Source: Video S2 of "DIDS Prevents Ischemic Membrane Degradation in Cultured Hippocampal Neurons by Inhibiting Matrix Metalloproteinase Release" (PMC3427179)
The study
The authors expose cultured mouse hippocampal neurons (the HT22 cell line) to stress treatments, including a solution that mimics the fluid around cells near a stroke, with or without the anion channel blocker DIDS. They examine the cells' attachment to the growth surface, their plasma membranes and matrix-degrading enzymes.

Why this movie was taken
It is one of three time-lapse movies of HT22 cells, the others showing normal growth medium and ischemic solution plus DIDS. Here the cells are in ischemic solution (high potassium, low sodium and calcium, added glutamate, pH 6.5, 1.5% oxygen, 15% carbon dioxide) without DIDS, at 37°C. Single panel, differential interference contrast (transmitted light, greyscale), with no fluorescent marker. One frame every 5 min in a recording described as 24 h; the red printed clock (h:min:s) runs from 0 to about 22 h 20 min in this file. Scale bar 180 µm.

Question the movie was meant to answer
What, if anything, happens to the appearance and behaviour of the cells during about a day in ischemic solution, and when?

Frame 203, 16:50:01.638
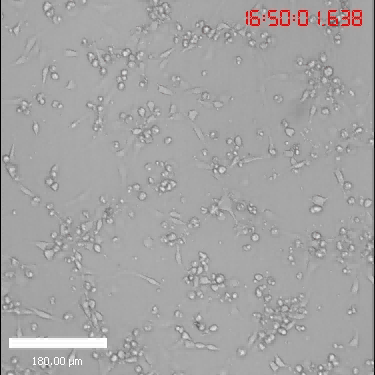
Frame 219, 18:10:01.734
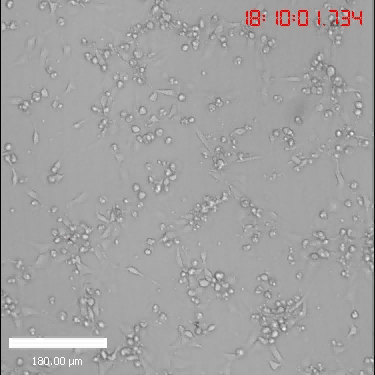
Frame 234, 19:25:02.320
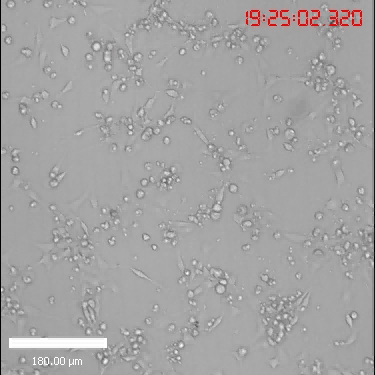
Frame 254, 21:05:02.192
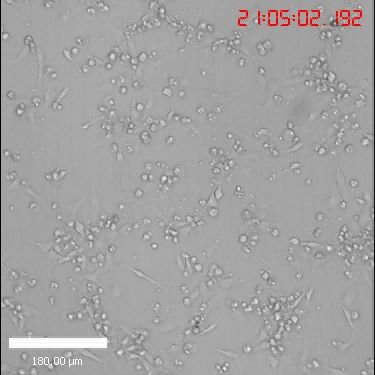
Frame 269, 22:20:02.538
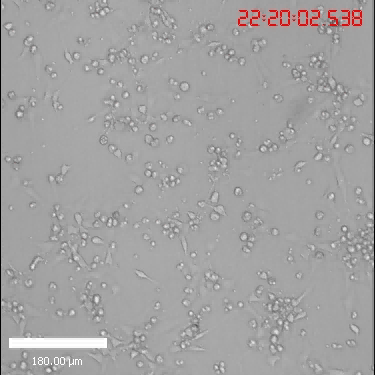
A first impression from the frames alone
A cell breaks into a cluster of beads for about an hour, then becomes one smooth sphere: failed cytokinesis or reversed apoptotic-like blebbing. Seen: a spindle shortens to a smooth sphere by about 19:20 and stays smooth for about 40 min. It is a tight cluster of separate-looking beads at 20:15-21:05, then a single smooth sphere from about 21:20 to the end, alone in a clear patch, so identity is fairly secure. Inference: rounding, a 30-60 min smooth phase and then violent blebbing is the sequence seen in dividing cells here, but this one yields no pair. That suggests cytokinesis attempted and aborted, giving one probably binucleate cell. The alternative is apoptotic-like blebbing reversed in the bath. Either would explain other knobbly cells that smooth without pairing (e.g. 14:35-15:20 below centre). Reading beads as death would overcount death.

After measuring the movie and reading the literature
Beaded cell ends shrunken, probably dying, not recovered
In stroke-like fluid one mouse neuron-line cell rounded up, broke abruptly into beads for about an hour and then became one smooth body with only about half its former bright area, which fits ordinary apoptosis-like death better than failed division or recovery, although no death marker was recorded.

No death dye or chromatin marker was recorded in this movie, so what follows about death rests on shape and size in single cells.

The named cell does what the first reader described. It retracts from a spindle to a sphere by 19:20, stays smooth for 50 minutes, and within one 5-minute step at 20:15 breaks into beads. About an hour later the beads merge and one smooth body remains to the end. It lies in a clear patch and can be followed frame by frame, without drift or repeated frames.

What the still frames hid is that the last body is not the first sphere restored. Its bright core is about half as large at a middle threshold (117 to 62 um2) and smaller at all four thresholds tried (ratios 0.61 to 0.43). It is also more refractile, with a dark spot. A measure that includes the dark halo falls much less: ring radius 7.9 to 7.0 um. So shrinkage is consistent in direction but uncertain in amount.

I followed four cells in this movie from sphere through beads to a smooth body. Three of four, including this one, end small, dense and round and do not visibly respread (95 to 56 and 122 to 84 um2 in the other two). One of these later turns greyer and granular. The fourth, in a crowd, becomes lobed and ragged and then mainly a large smooth body that elongates (164 to 136 um2). These four were chosen by eye and give no rate.

The best reading for the named cell is apoptosis-like death: contraction, blebbing, and collapse into a remnant. This is textbook behaviour and fits the blebbing and vital dye uptake that the source paper reports under this solution. Failed division should keep the cell's volume; recovery should restore it. One rival is harder to remove. In three of three clear divisions the summed area is kept or rises, so a single daughter would be about the size of this last body. Against that, no second body is seen and the beads are many and long-lasting. One cell in normal medium goes from sphere to two lobes to a smaller sphere and later flattens, which shows that size alone does not prove death.

The first reader's wider caution, that beads alone are not death, survives: dividing cells bleb briefly, and HT22 cells recover from blebbing after ethanol washout. The headline reading, failed cytokinesis or reversal in this cell, is not supported. The paper passages and figures opened do not describe the sequence, but the biology is ordinary.

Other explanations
1. Division with one daughter lost, or two stacked vertically (about 0.09). For: in 3 of 3 clear S2 divisions summed area is kept or rises (128 to 136, 117 to 137, 122 to 153 um2), so one daughter is about half or a little more of the mother, close to the target's 0.53. Size alone therefore cannot exclude this. The S1 cell (310,53), 163 to 101 um2 and later flattening, may be such a case. Against: no second body in the clear patch, and many small beads for about an hour where clear divisions give two lobes in 1-3 frames.
2. Reversible blebbing with recovery (about 0.08). For: HT22 cells recover from ethanol blebbing (PMC10329692). Against: that was after washout; here the solution stays and the cell does not respread by the end of the movie.
3. Failed cytokinesis, one binucleate cell (about 0.07). For: round phase like dividing cells, and dividing cells bleb briefly (frame 29; S1 frames 44-45). Against: no furrow into two main lobes, and core area halves where volume should be kept.
4. Different cell, focus, compression or splice (about 0.04). Against: continuous tracking, sharp neighbours, no drift or duplicates.

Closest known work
PMC5713361 (opened, passages), nearest: review of execution-phase apoptosis, with a 'round-shaped' form showing contraction, blebbing, detachment and round final morphology, then secondary necrosis in vitro. Same kind of sequence; differs in genotoxic triggers and other cell lines. Left as new: only its timing in one HT22 cell in this solution.
PMC10329692 (opened, passages): SH-SY5Y, PC12, HT22 and Neuro-2a cells shrink and bleb in ethanol and recover after washout. Same line and blebbing; differs in stressor, washout and recovery to normal shape.
PMC3427179 (source, opened): population blebbing and dye uptake in the same solution, no single-cell sequence.
PMC6120658 (opened, a check, but only the reference list came back; abstract): apoptosis during mitotic arrest; relevant only if rounding was mitotic.
PMC1526740 (abstract only): glutamate-induced apoptosis in HT22 and cortical cells.
PMC12401683 (abstract only): apoptotic disassembly versus lysis.

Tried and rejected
Round-cell template detection gave 11 tracks in S2 and 6 in S1 at a strict threshold and 110 in S2 at a looser one. It recovers clear divisions and the target, but montages at low magnification are not a census, so no rate is given. An early core measurement of cell A and a zoom of C were mis-centred and repeated. In a check the pair at (213,348) was cut off by the window, giving a false fall; a check with a wider window gives 117 to 137 um2. I dropped my earlier idea that size after smoothing separates dying from living cells: a single daughter, and the S1 cell at (310,53) that later flattens (ratio 0.62), have similar sizes. I also dropped a volume-loss percentage, because core and halo measures disagree on the amount. Whether rounding was mitotic could not be tested.

